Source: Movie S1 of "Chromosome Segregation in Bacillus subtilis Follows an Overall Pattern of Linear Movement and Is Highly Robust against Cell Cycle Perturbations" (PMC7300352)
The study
The authors label the region near the replication origin of the B. subtilis chromosome with fluorescent repressor proteins bound to operator arrays, track duplicated origins every 10 s for about an hour in live cells under the microscope, and compare the tracks with computer simulations and with cells treated with drugs that disturb DNA replication.

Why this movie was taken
It is a control for the imaging conditions, not a film of origins. Cells from minimal medium cultures (25°C, shaking) are placed on a pad of agarose made with the same medium, under a coverslip, where oxygen may be limited. Bright-field only, single panel, no fluorescent marker shown; no drug treatment is mentioned, and the exact strain is not stated for this movie. One image every 5 min, 22 frames, printed clock 0 to 105 min, played at 6 frames per second. Scale bar 10 µm.

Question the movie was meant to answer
What do the cells do over time under these microscopy conditions; do they grow or divide, and if so, how does this change over the recording?

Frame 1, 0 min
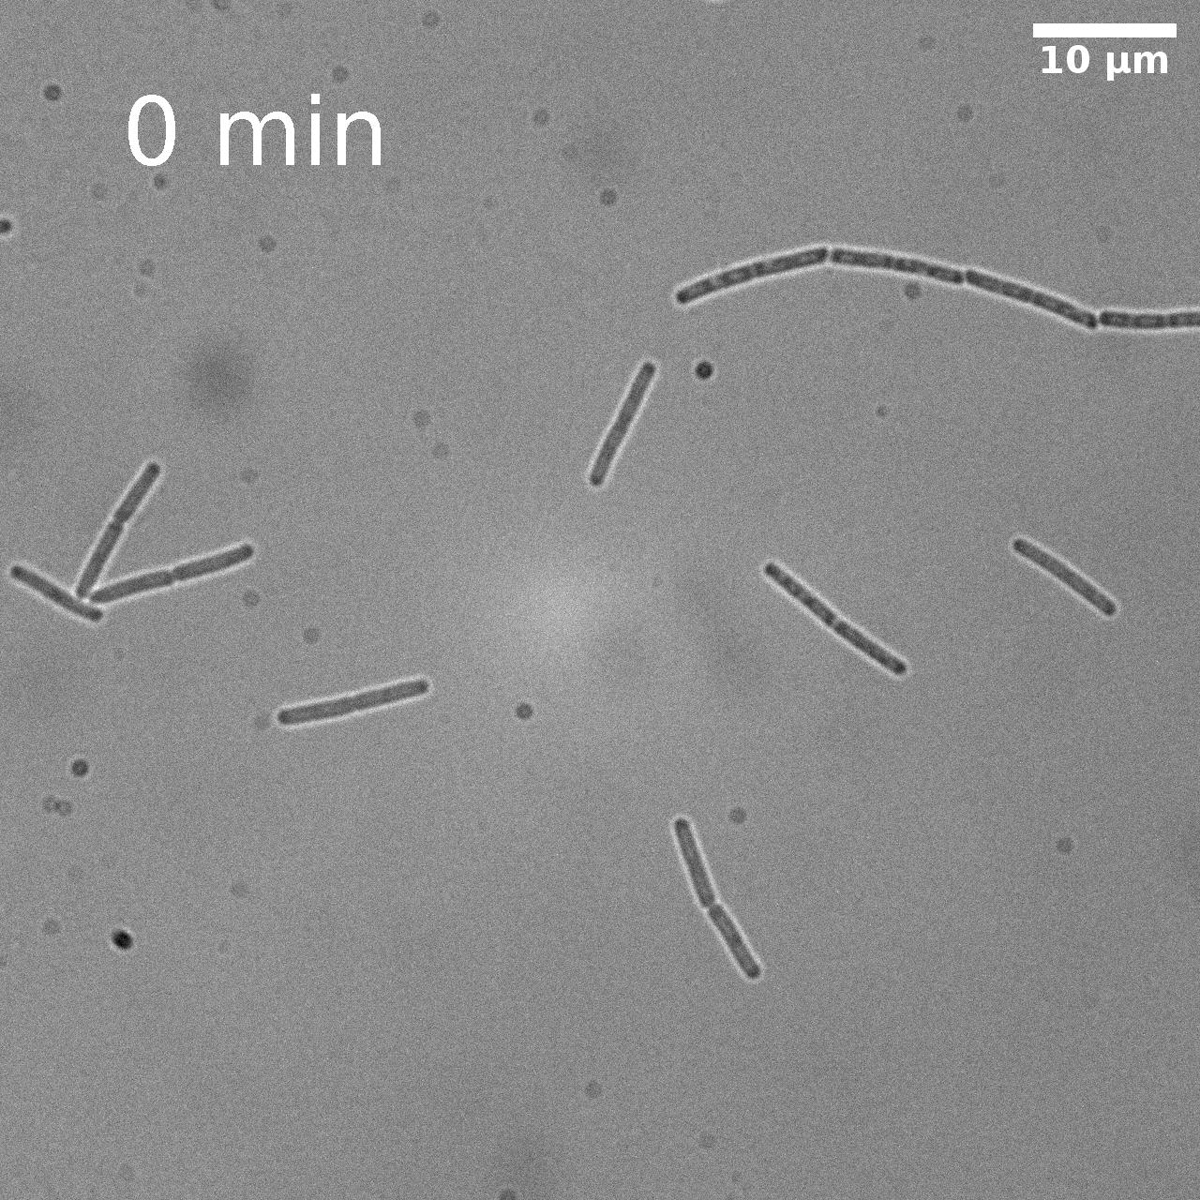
These are *Bacillus subtilis* cells, Gram-positive rods that lengthen by inserting new peptidoglycan along their side walls at roughly constant width. At mid-cell, FtsZ organises the division machinery that builds a septum across the rod. Autolysins must then cut the shared wall before sisters part, so divided cells often stay linked as pairs or chains. In growing cells this cycle is coordinated with chromosome replication and segregation. The control therefore asks whether cells under the coverslip, where oxygen may run short for an organism that grows best by respiration, still elongate and divide while origins would be tracked.

At the start the population looks like a recently growing culture caught at several division stages. Most units are about 8 to 12 µm long, and several carry a notch or narrow cleft near the middle, so they are probably sister pairs with a completed or nearly completed septum; others show no clear division site. One chain of at least four such units bends at its junctions, consistent with delayed separation. Cells are intact and dark against the pad, with no sign of lysis. Patchy internal contrast in the chain cannot be assigned to nucleoids without a marker. One frame cannot show whether growth continues; later lengths and new notches will.

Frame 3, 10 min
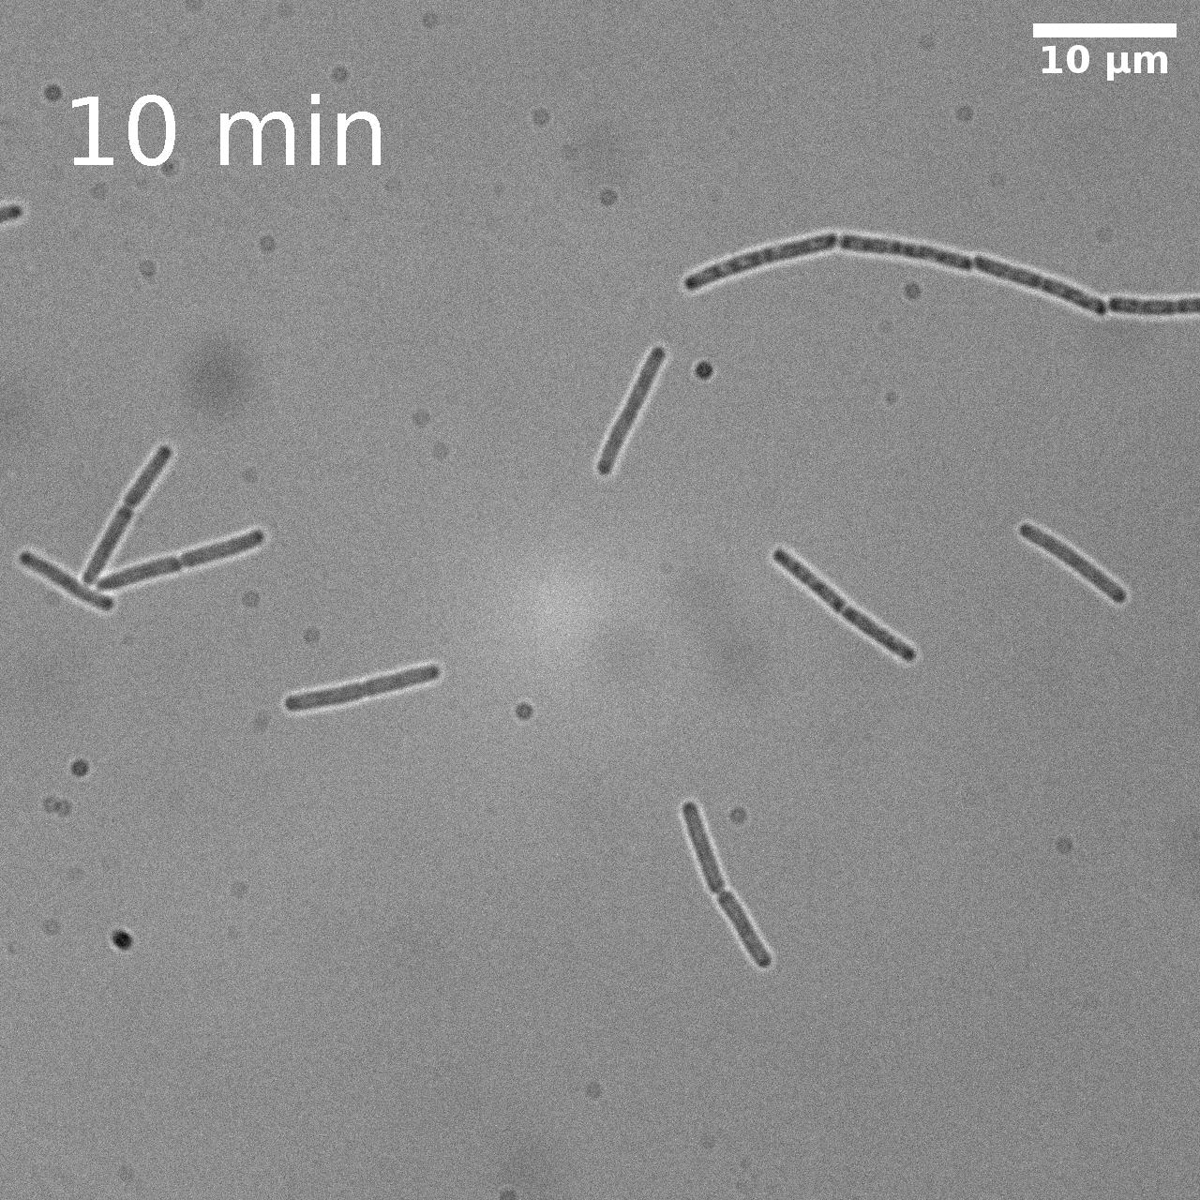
The unchained cells appear to be still elongating, but slowly. The two lone rods beside the chain and farthest from the clustered cells, and the sister pair below them, each gain roughly 3 to 4% in length over 10 min at unchanged width. The clustered cells gain about 2 to 3%. These increments are close to measurement error, but most point the same way, so side-wall synthesis and turgor-driven stretching probably continue. If sustained, 3 to 4% would mean a length doubling in about 3 to 4 h.

Growth may be uneven: the chain's visible units and the mottled central pair lengthen by only about 1% or less, which is not distinguishable from no growth. Their internal texture could reflect a different physiological state, but bright-field cannot settle this.

No sister pair separates and no convincing new septum forms. Existing clefts persist, which is unsurprising over so short an interval. All cells shift together, so this is drift, not swimming; the rod entering at the edge is not a new cell.

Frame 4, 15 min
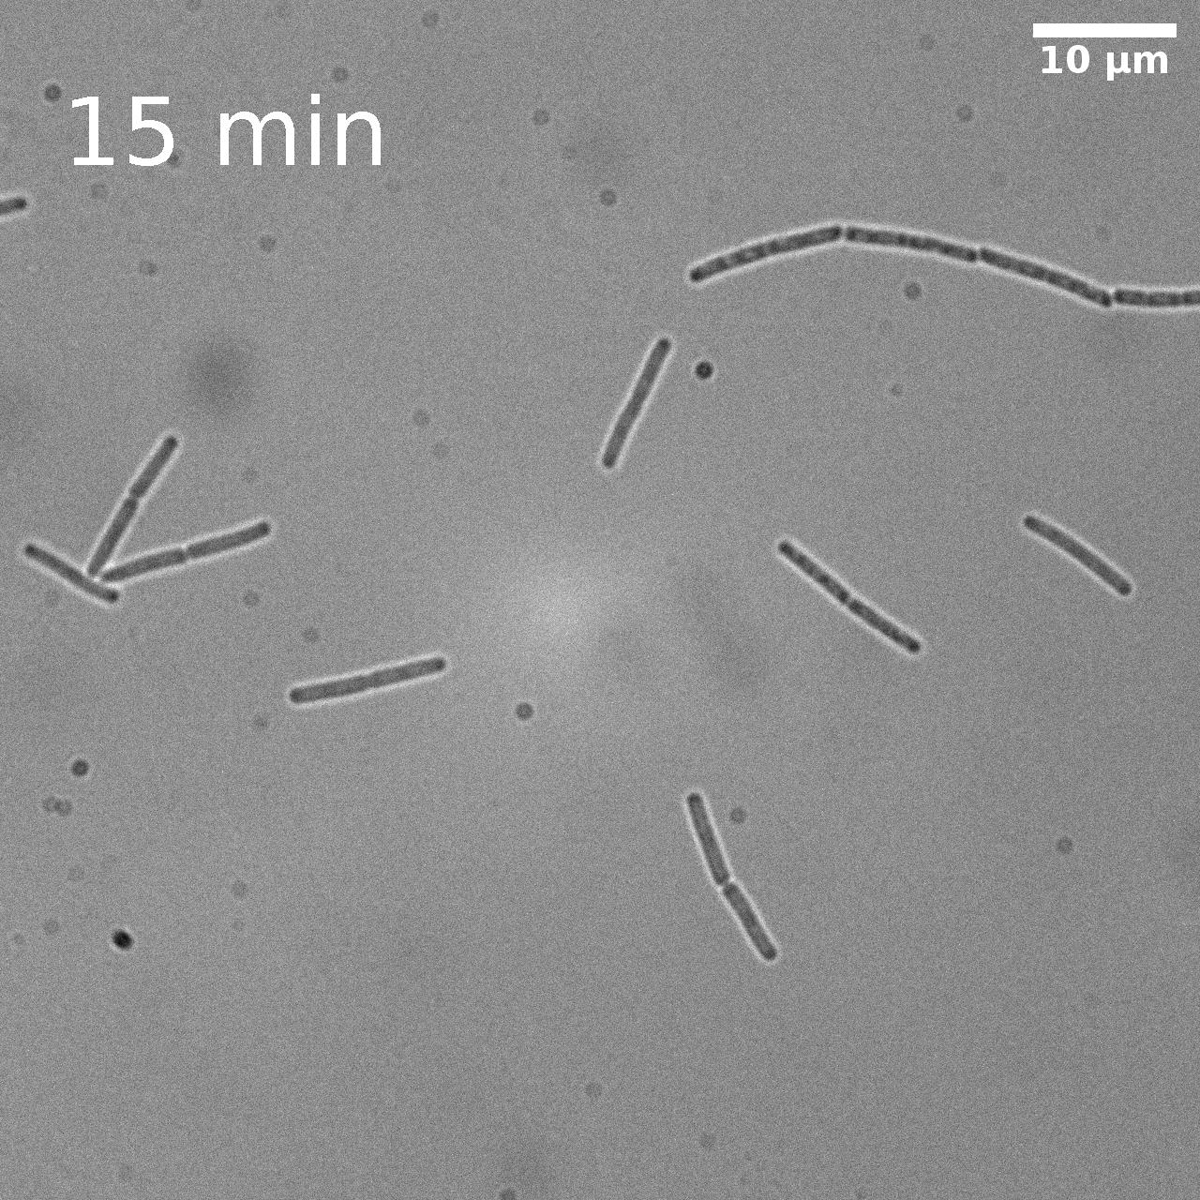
The evenly textured cells keep elongating slowly, so side-wall synthesis has probably not stopped under the coverslip. The lone rods, the lower sister pair and the cluster's cells each add only about 1 to 2% in 5 min at unchanged width. That is barely above measurement error for any one cell, but it continues the earlier trend. The rate is too uncertain to say whether growth is speeding up or slowing.

The mottled cells still show no measurable growth: the central pair is unchanged and so are the chain's three complete units. This strengthens the suspicion of two physiological states. Because a mottled pair lies only micrometres from growing rods, a general oxygen shortage alone would not easily explain the difference. These cells may have arrived stressed, with low energy or altered turgor, but bright-field cannot distinguish these.

No pair separates and no new septum is evident. Some existing clefts look slightly crisper, which could be continuing constriction or just focus.

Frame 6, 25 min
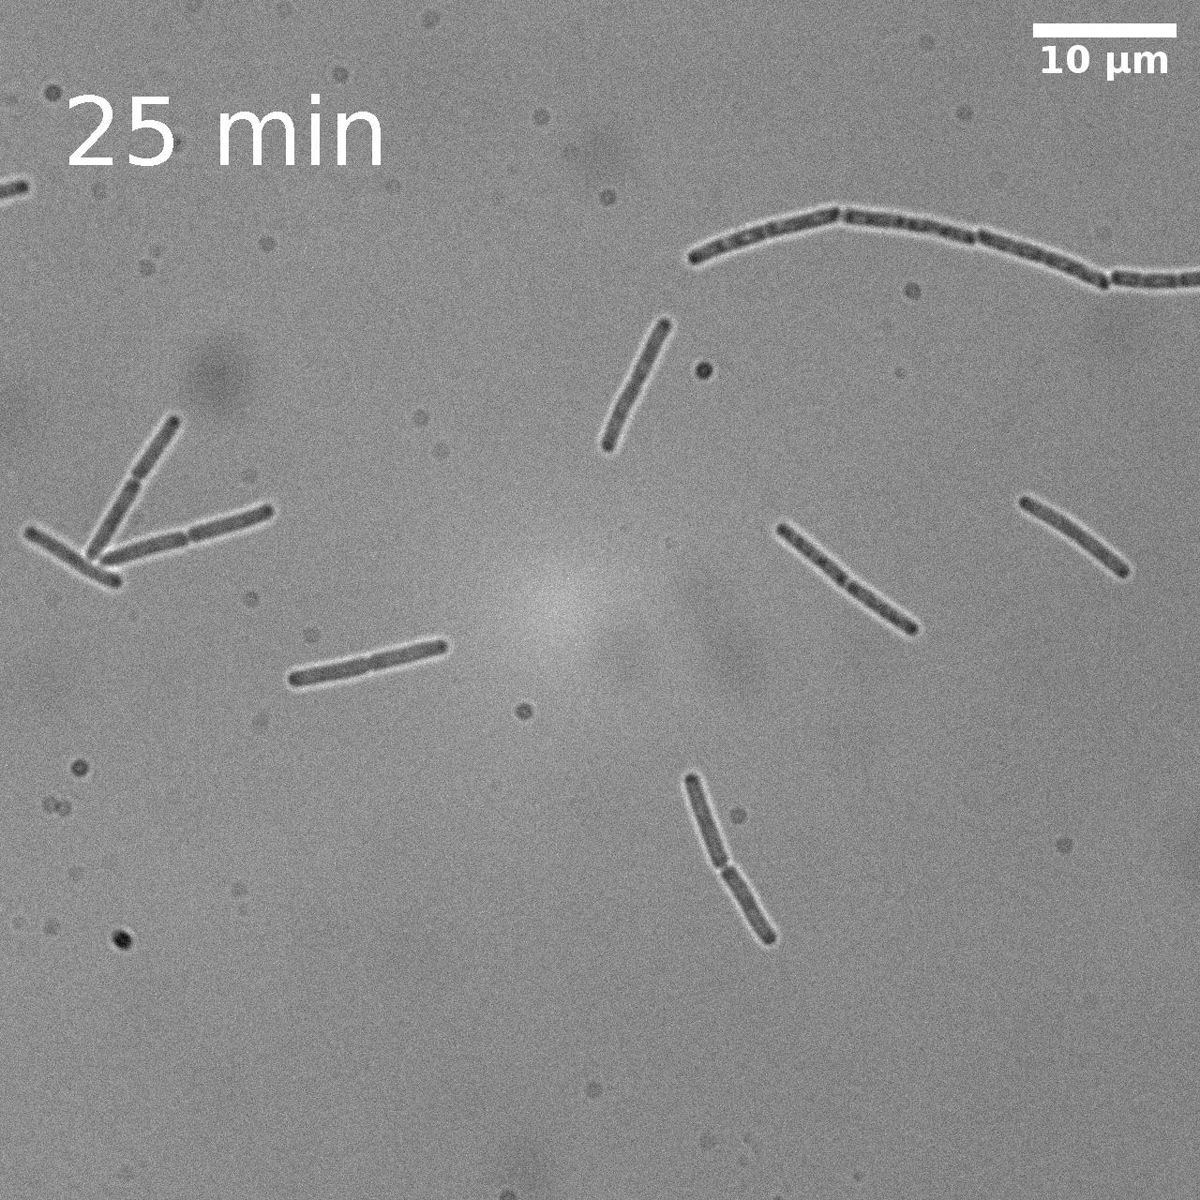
The evenly textured cells are still lengthening at about their earlier pace, so wall synthesis continues and any oxygen limitation under the coverslip has not stopped it by 25 min. The two lone rods, the lower sister pair and the cluster's cells gain roughly 2 to 3% in 10 min at constant width, which implies a doubling time of about 4 to 5 h.

Division also seems to advance in cells that had already begun it. The junction of the lower pair is now paler and more pinched than at the start, while the cleft of the non-growing central pair is unchanged, so focus alone is an unlikely explanation. Autolysins are probably splitting the septal wall there so that the new poles can round up. The pair between the cluster and the lower pair has a mid-cell cleft that is a little clearer than at the start, but its change over this interval is small. Sisters remain attached in both.

The mottled chain and central pair again show no growth beyond measurement error. They stay intact and keep their texture, consistent with arrested or very slow cells rather than lysing ones. The cause remains unknown.

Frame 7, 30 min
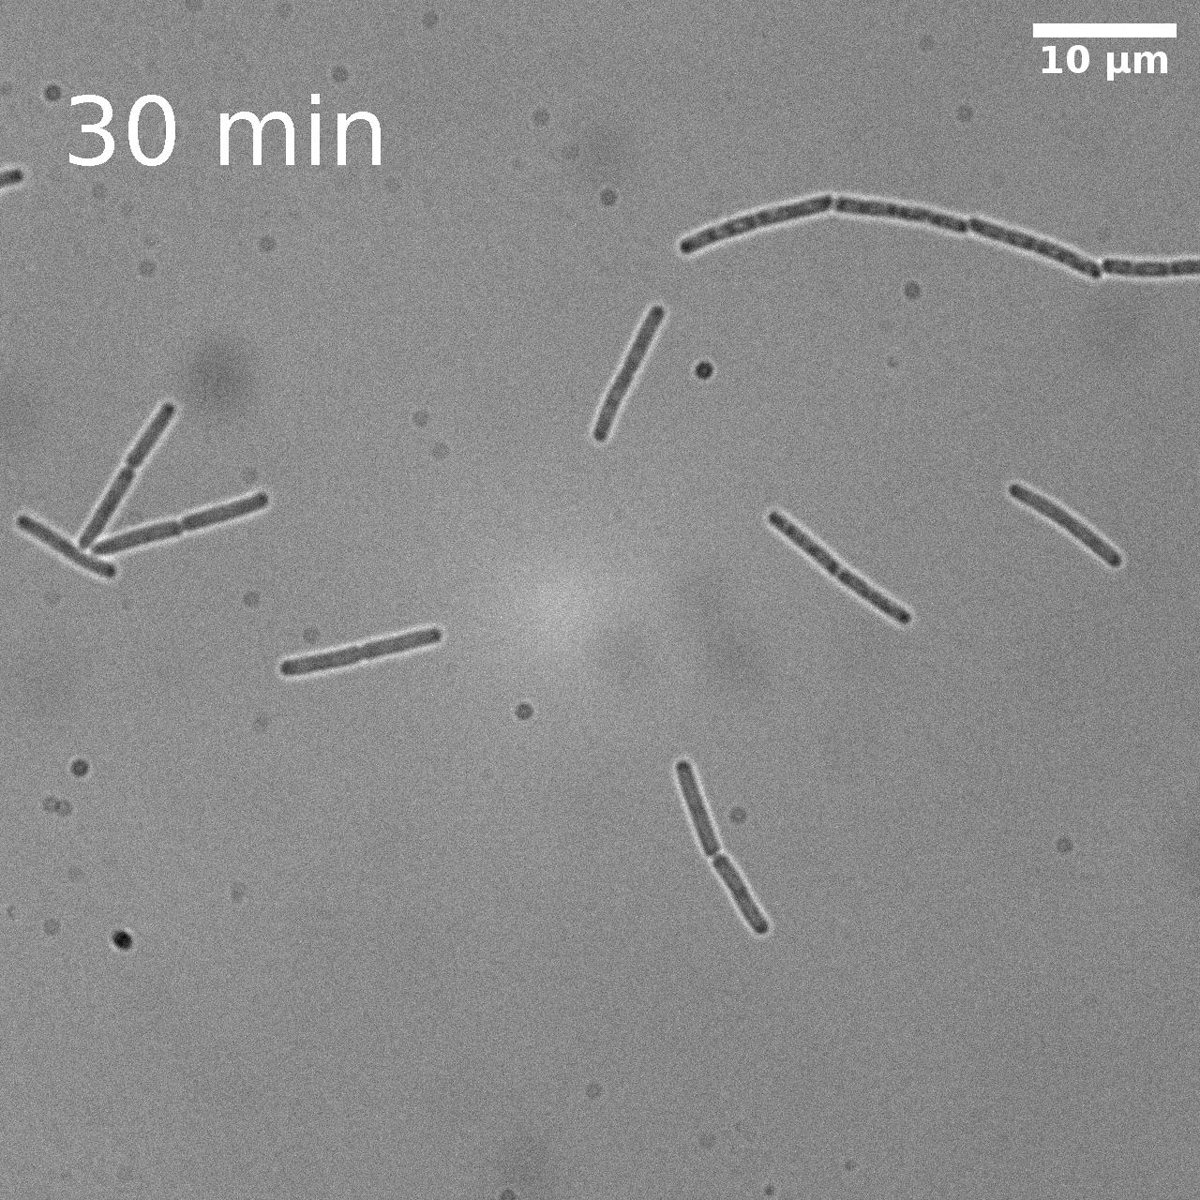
The growing cells keep elongating, so side-wall synthesis probably continues at half an hour under the coverslip. The lone rods, the cluster's cells and the lower and neighbouring pairs each gain roughly 1 to 2.5% in 5 min at unchanged width. Differences between them are no larger than measurement error, so no group can be called faster or slower than another.

Division does not visibly advance in this interval: no sisters part, no new septum is convincing, and the clefts of the lower pair and of the pair between it and the cluster are as deep as at 25 min. Septal wall splitting, if it continues, is too slow to show over 5 min.

The mottled chain and central pair remain intact without measurable growth, still consistent with slow or arrested cells. So far, slow elongation without completed separation is the supported picture.

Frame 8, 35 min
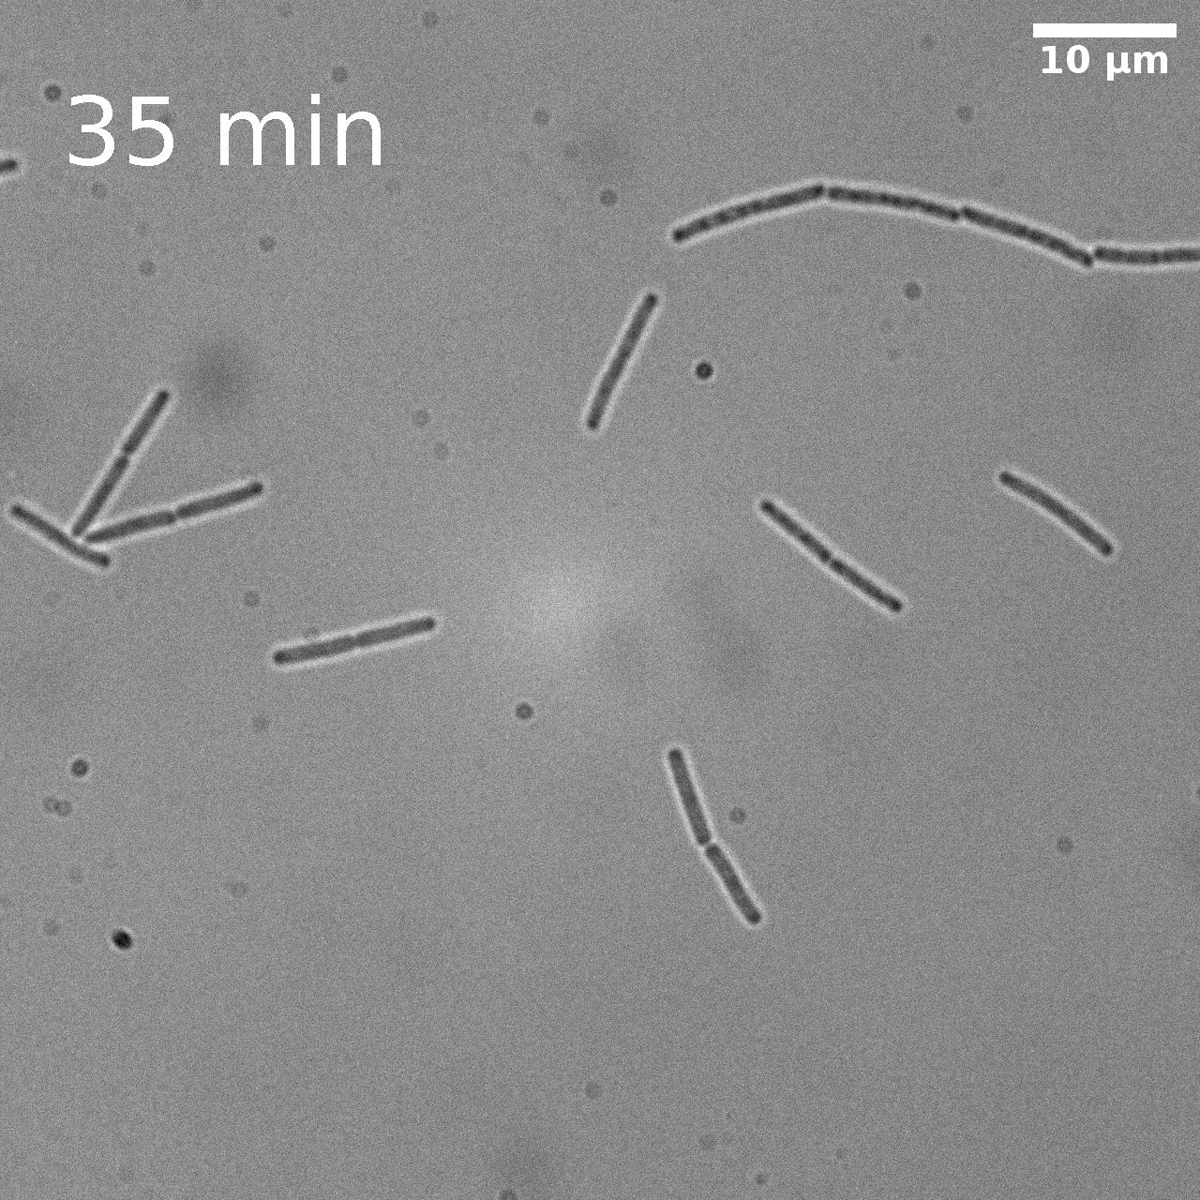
The evenly textured cells keep elongating slowly, so side-wall synthesis probably continues at 35 min under the coverslip. Most growing units add roughly 1 to 2% in 5 min at unchanged width, and the lone rod farthest from the chain about 3%. The differences are close to measurement error, so neither slowing nor speeding up can be claimed.

The chain units and the central pair still do not lengthen measurably. Their mottling looks softer now while all the cells show broader halos, so focus affects it. Texture is therefore a weak guide to physiological state; the lack of measurable growth is the firmer evidence for slow or arrested cells.

No sisters separate and no new septum is convincing. The cleft in the pair between the cluster and the lower pair is somewhat deeper than at 30 min, while the central pair's cleft is no deeper despite the same change in focus. This makes slow progress of constriction or wall splitting the likelier reading, though the step is small.

